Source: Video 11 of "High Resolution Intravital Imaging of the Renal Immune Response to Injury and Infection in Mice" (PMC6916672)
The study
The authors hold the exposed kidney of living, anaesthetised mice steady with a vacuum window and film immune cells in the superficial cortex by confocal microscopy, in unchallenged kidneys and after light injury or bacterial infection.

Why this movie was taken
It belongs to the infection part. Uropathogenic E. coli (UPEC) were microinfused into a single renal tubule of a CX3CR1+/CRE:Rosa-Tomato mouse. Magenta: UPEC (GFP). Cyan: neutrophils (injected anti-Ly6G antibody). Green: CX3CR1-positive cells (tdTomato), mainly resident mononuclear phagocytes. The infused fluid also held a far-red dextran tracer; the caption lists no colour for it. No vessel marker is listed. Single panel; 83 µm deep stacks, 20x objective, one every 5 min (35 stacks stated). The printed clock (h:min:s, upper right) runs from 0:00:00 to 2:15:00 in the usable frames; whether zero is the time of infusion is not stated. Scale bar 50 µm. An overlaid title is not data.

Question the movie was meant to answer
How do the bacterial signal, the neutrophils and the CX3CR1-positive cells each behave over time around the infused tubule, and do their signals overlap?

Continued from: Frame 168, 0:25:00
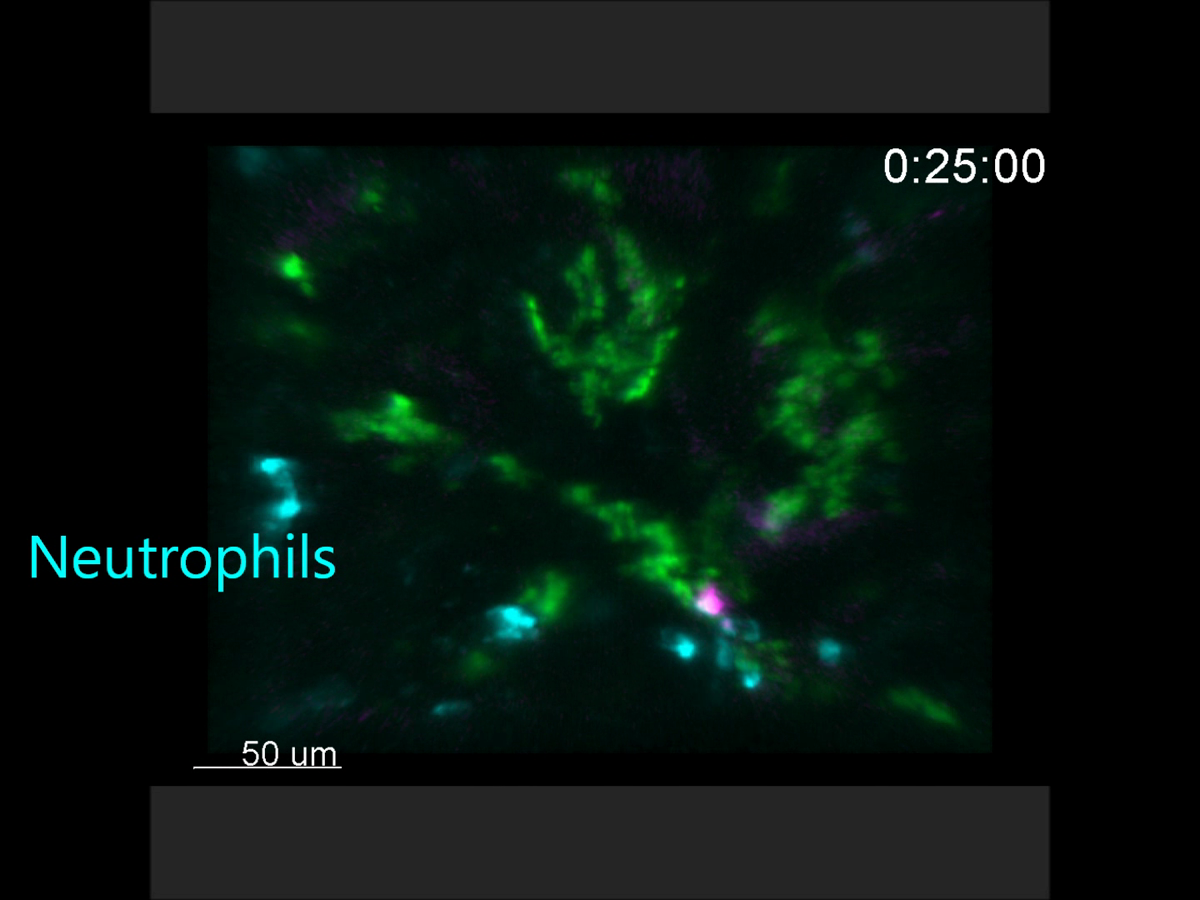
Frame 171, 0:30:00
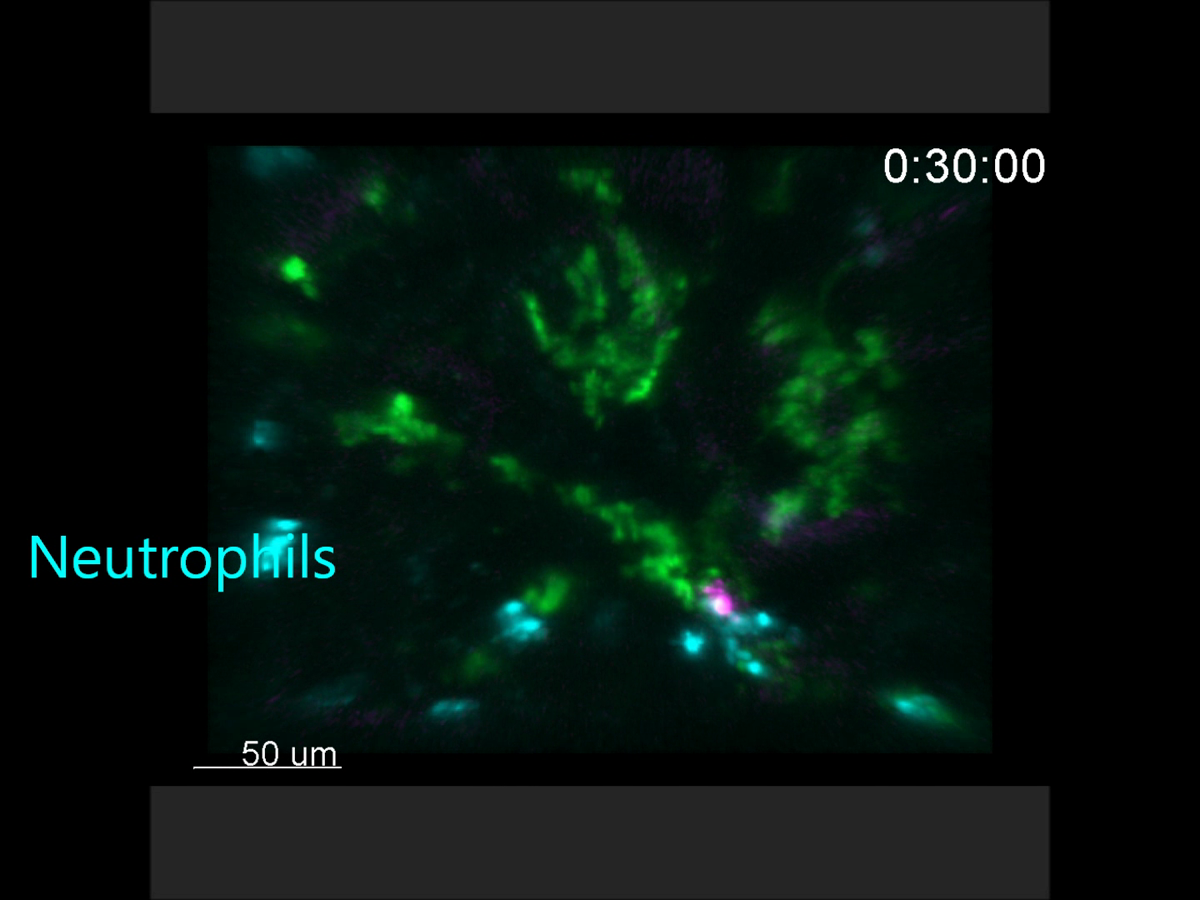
Neutrophils now press directly against the bacteria, and the UPEC focus changes shape where they meet. The dim, rimmed Ly6G-positive profile at its edge has become a group with two bright spots. The UPEC focus has become lobed, with its brightest mass on the neutrophil side and a thinner lobe toward the CX3CR1-positive chain, and its palest part now lies next to the Ly6G signal. It and the neighbouring neutrophil both sit 2–3 µm farther along in the same direction, a step no larger than the wander between earlier stacks, so this is not evidence that either was moved. Its total area is unchanged. Neutrophils may be handling or engulfing bacteria, but superposition in depth remains possible, and clearance is not evident.

Recruitment is not confined to this site. A bright Ly6G-positive cell now overlies a CX3CR1-positive cell about 75 µm away, while another near the bacteria has disappeared; they could be the same cell. At the far edge, two bright neutrophils have given way to one dim and one bright signal in new positions, so cells there are still exchanging or crawling.

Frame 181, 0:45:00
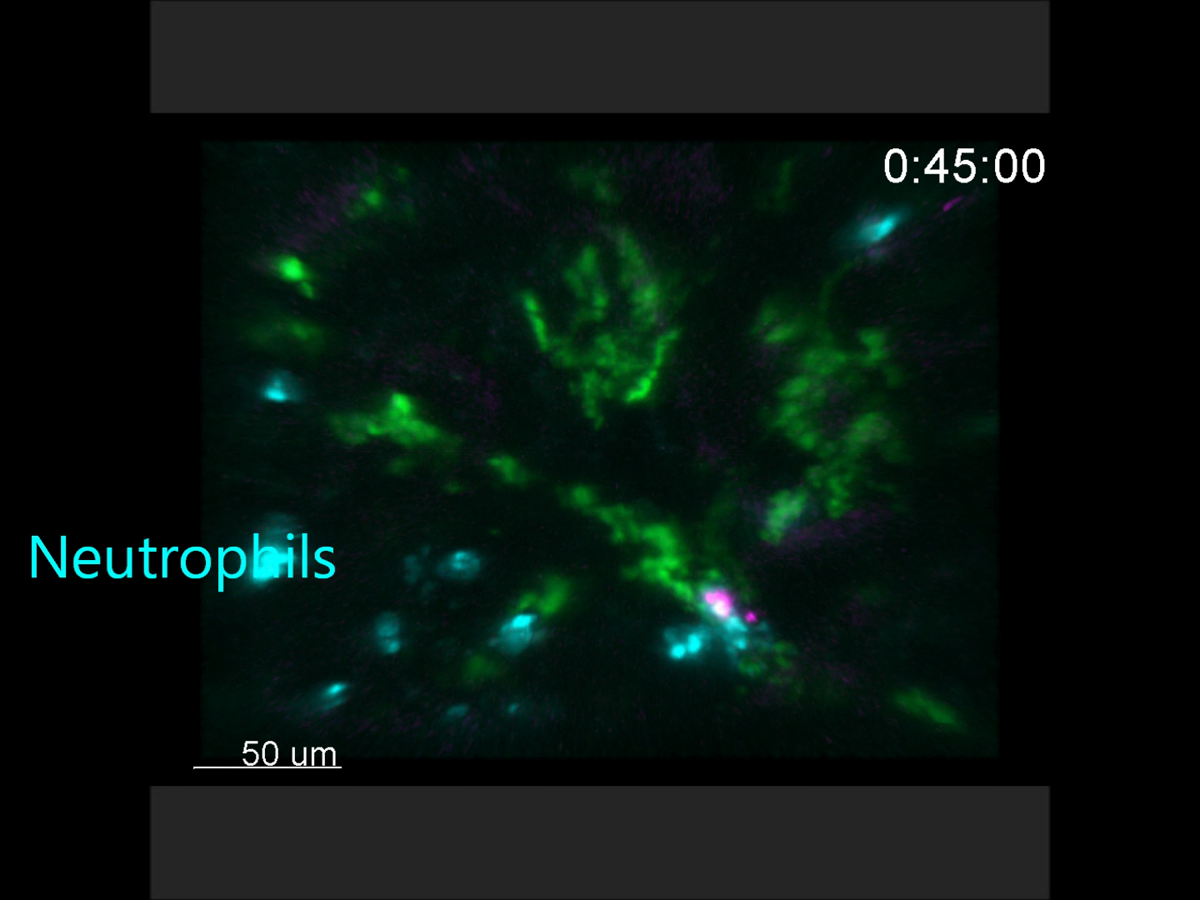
Neutrophil recruitment is broadening across the cortex while a smaller group stays at the bacteria. On the side of the isolated CX3CR1-positive cell away from the infection, 30–55 µm from that cell and roughly 90–120 µm from the UPEC focus, several dim, rimmed Ly6G-positive profiles emerged by 35 minutes and sharpened by 40; similar profiles remain now. They probably represent newly arrested or slowly crawling neutrophils still acquiring antibody, so a wider endothelial response, more than contact with the phagocyte, may hold cells here. One bright neutrophil does sit directly against the isolated phagocyte, where Ly6G signal has been present in every stack since 5 minutes. Elsewhere turnover continues: the elongated cell beyond the focus left within five minutes, and a bright one appeared at the opposite edge only in the last step.

At the infection, the neighbouring neutrophil has become a multi-spotted cluster, while the group touching UPEC has dimmed but still overlaps the pale edge. A compact UPEC-positive satellite now sits about 10 µm from the main focus, near where a bright Ly6G spot lay. Bacteria carried by a neutrophil, displaced along the tubule or multiplying locally could each explain it. The focus persists without clear clearance, and the resident network stays fixed.

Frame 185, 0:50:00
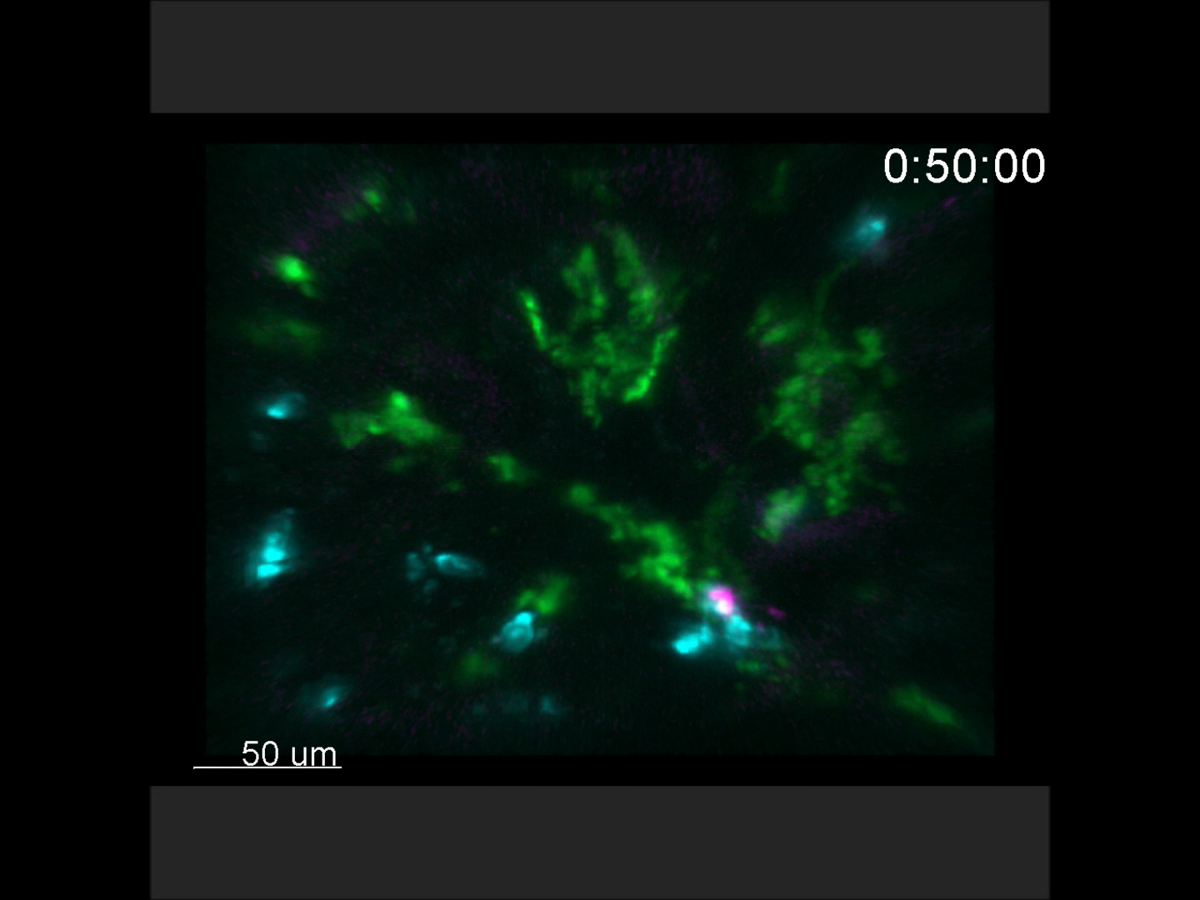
Neutrophils are tightening around the bacteria while those elsewhere keep turning over. The Ly6G-positive group touching the UPEC has brightened into a more compact body pressed against the focus. A pale rim has also appeared on the phagocyte-facing side, which could mean neutrophils now partly enclose the bacteria, although mixed signals in depth could look the same. The neighbouring cluster has condensed into one elongated, bright profile, fitting a cell or tight group becoming polarised.

The UPEC satellite now lies about 18 µm from the main focus, roughly 8 µm farther out, and is dimmer and stretched. If it is the same object, something moved it, so local multiplication is a weaker explanation than neutrophil transport or displacement along the tubule; no clear Ly6G signal encloses it. The main focus persists.

Farther away, one two-lobed neutrophil has vanished, another has shifted about 6 µm, and a rounded one has lengthened, so these cells are mobile or only briefly held. The resident network stays fixed.

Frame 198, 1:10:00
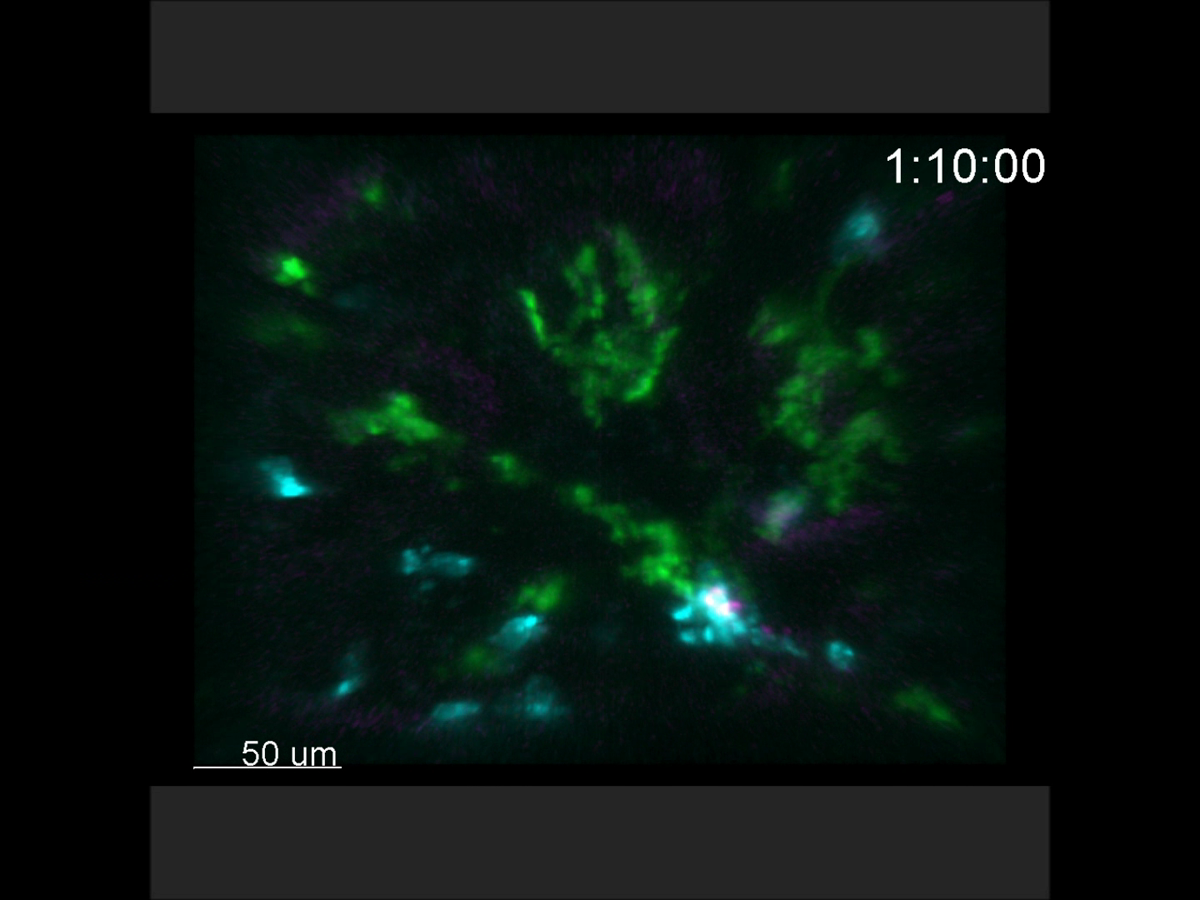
Neutrophils are now swarming onto the bacteria, and the bacterial mass has begun to break up inside them. Two Ly6G-positive cells appeared beyond the focus at 55 minutes, about 30 and 40 µm away. By 1:00, probably the same cells lay roughly 25–30 µm off in a broken stream, and by 1:05 the signal had packed around the UPEC. The resulting multi-spotted cluster spans about 25 µm and also reaches the side facing the CX3CR1-positive chain. In wounds, clustering neutrophils release LTB4 that draws in more of them [PMC7372224], and a similar relay may operate here.

About 70% of the UPEC area now overlaps Ly6G, leaving a small UPEC-only edge. That far exceeds the baseline overlap and makes engulfment more likely. The focus was still one intensely bright mass at 1:05; now it is divided into several lobes, dimmer at its peak. It still covers about 120 µm², as it did at clock zero, so bacteria are being divided up rather than visibly lost. Projection still prevents a reading of uptake or killing. The satellite has broken into faint specks beside a Ly6G streak, fitting dispersal or transport.

Recruitment still extends beyond the focus: neutrophils brightened along one tissue edge, and one remains beside the isolated CX3CR1-positive cell. The resident network does not move, so neutrophils account for the convergence.

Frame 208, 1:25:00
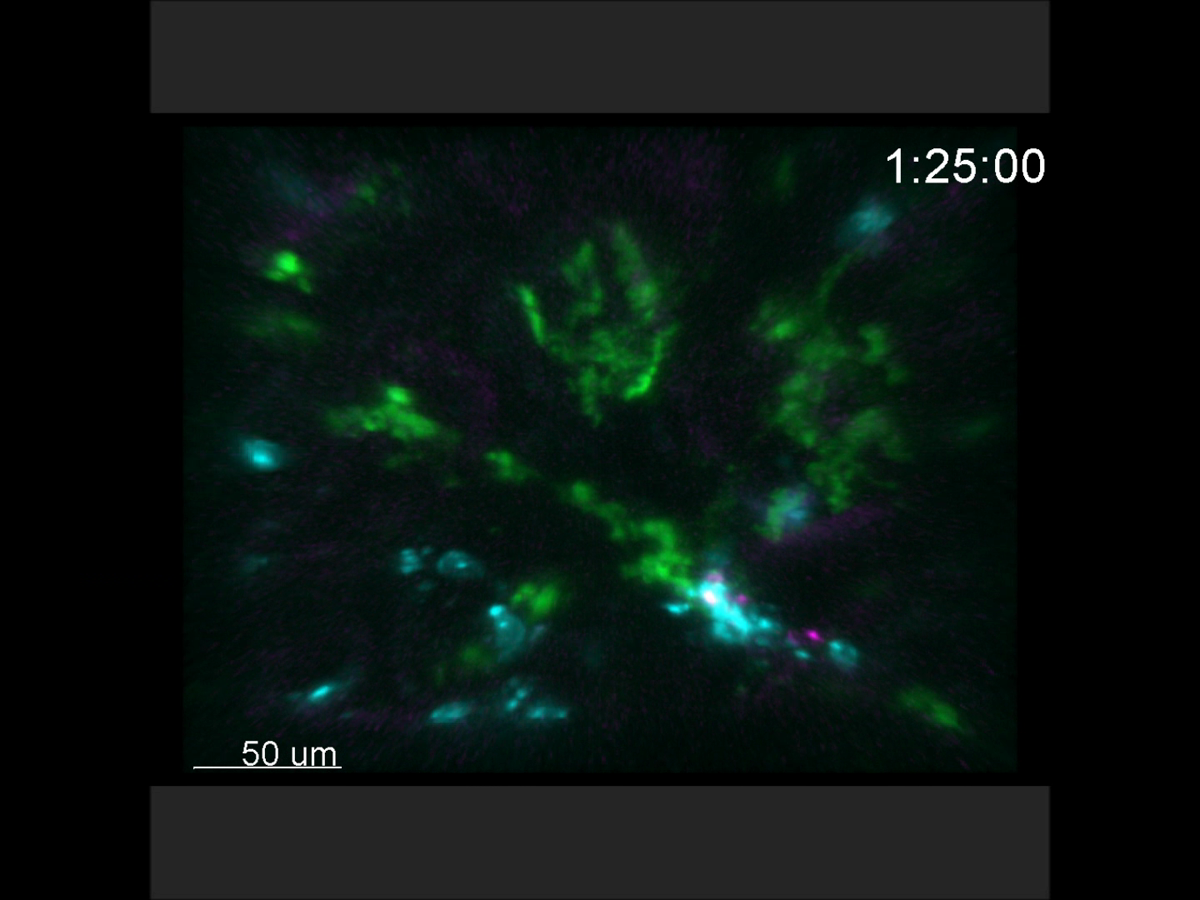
Neutrophils now form a sustained cluster over the infection, and the bacteria are being divided up inside it. The Ly6G-positive mass has drawn out to about 35 µm, extending away from the CX3CR1-positive chain. The UPEC focus is split into a bright core and at least two weaker lobes a few micrometres away. Together they still cover about 120 µm², much as at clock zero, but more than 80% of that area now overlaps Ly6G and the peak brightness has dropped since 1:05. This fits neutrophils breaking up the bacterial mass, probably by taking up parts of it, before any clear fall in its total extent.

A compact UPEC-positive spot was distinct again by 1:15 and now lies about 36 µm from the focus, brighter than ten minutes ago and with a weaker second body about 7 µm from it. A small Ly6G-positive body has sat some 6 µm from this satellite since 1:15 without enclosing it, and a larger outlying neutrophil lies beyond. Neutrophil transport or movement along the tubule could have brought the bacteria here.

Elsewhere, bright neutrophils at the far edge appear and vanish between stacks, whereas one beside the isolated CX3CR1-positive cell has kept its place and polarity since 1:15, suggesting local retention. The mixed patch now shows clearer Ly6G, so a neutrophil probably contributes there. The resident network stays fixed.

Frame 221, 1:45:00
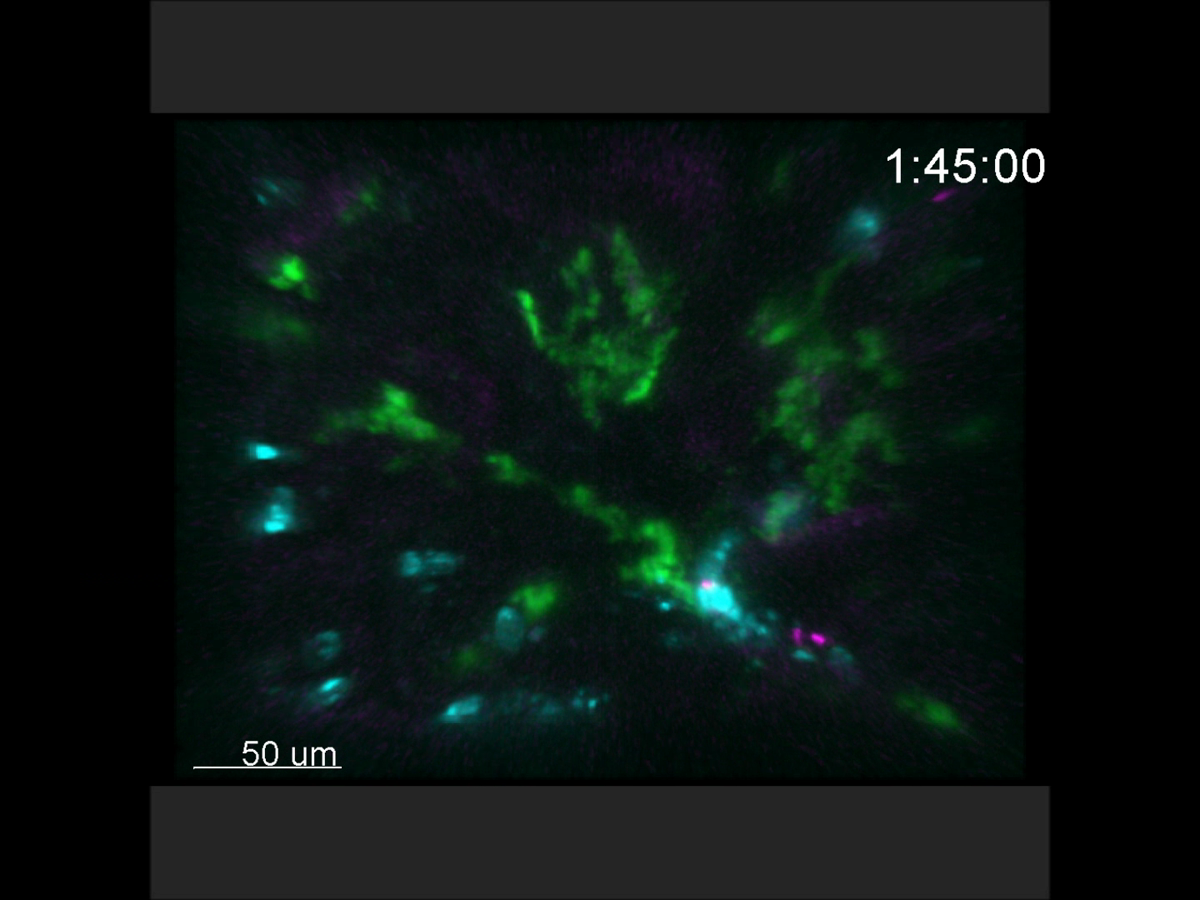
The visible bacterial mass is now shrinking inside the neutrophil cluster. UPEC signal over the original focus has fallen from about 120 µm² at 1:25 to about 35 µm², leaving one compact spot at the edge of a bright Ly6G core. The UPEC signal can be read separately where it overlaps Ly6G, so this is a real loss of bacterial fluorescence rather than masking. Uptake with degradation fits; GFP quenching or removal of bacteria would also do so. Between 1:25 and 1:30 a faint Ly6G-positive arm extended from the core to about 15 µm and has since brightened. It points toward the mixed patch, whose own Ly6G has weakened, so cells may be joining from that side, though the direction of travel is unresolved.

The satellite has barely moved in 20 minutes. Its two bodies, still about 7 µm apart, brightened until 1:35 and have since held steady. A small Ly6G-positive body stays some 5–6 µm away without enclosing them. Separation of a clump or a change of depth could explain the brightening as well as growth; staying in place weakens ongoing neutrophil transport. The small UPEC-channel specks at the field's edge, roughly 150 µm away and present at clock zero, are bright again, possibly bacteria in another tubule segment.

The neutrophil beside the isolated CX3CR1-positive cell stays but has lost its bright pole, so retention there does not require stable polarity. Far-edge neutrophils keep turning over; the resident network holds position.

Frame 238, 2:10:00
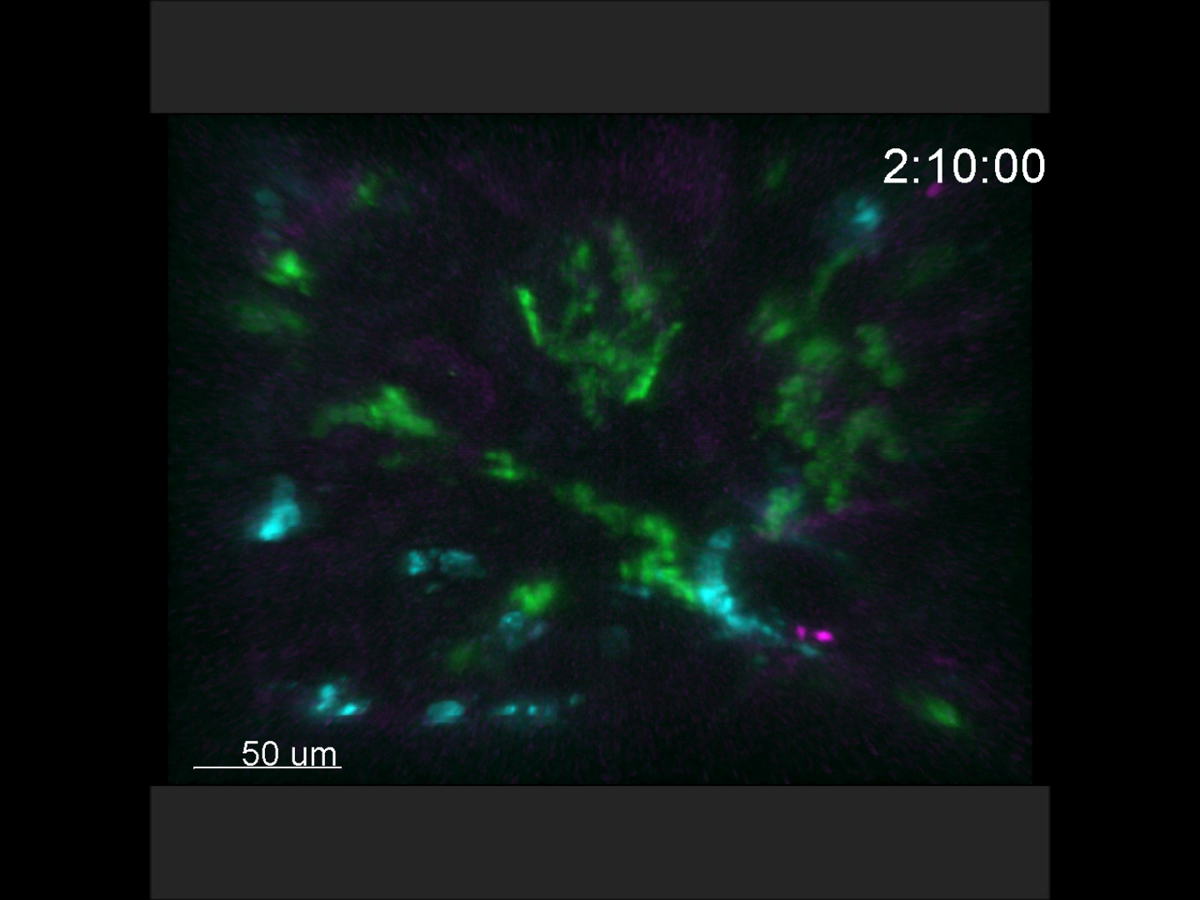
Neutrophils have spread from a packed core into a curved band, and the last UPEC signal at the original focus is no longer detectable. The band runs about 60 µm around a dark, probably tubular space, suggesting cells following a capillary or the tubule's margin. The UPEC spot in the core shrank from about 35 µm² at 1:45 to a faint 17 µm² at 2:00 and was gone by 2:05. Ly6G does not hide UPEC signal here, the adjoining CX3CR1-positive chain has kept its brightness, and the satellite stays bright, so neither masking nor a general loss of signal explains this. Uptake with degradation is likely, but GFP quenching in acidic phagosomes or bacterial removal would look similar, so killing remains unproven.

Clearance is incomplete: the two satellite bodies persist about 8 µm apart. The small Ly6G-positive body beside them remains 5–6 µm away, having come within about 3 µm at 2:00 without enclosing either. Their unchanged number, spacing and brightness since 1:35 give no support for growth.

Farther away, two neutrophils clearly separate from 1:50 have stayed at a site where Ly6G-positive profiles have lingered since about 0:40, unlike the cells at the tissue edges, which keep rearranging. The neutrophil beside the isolated CX3CR1-positive cell has become smaller and more punctate. The resident network remains fixed.

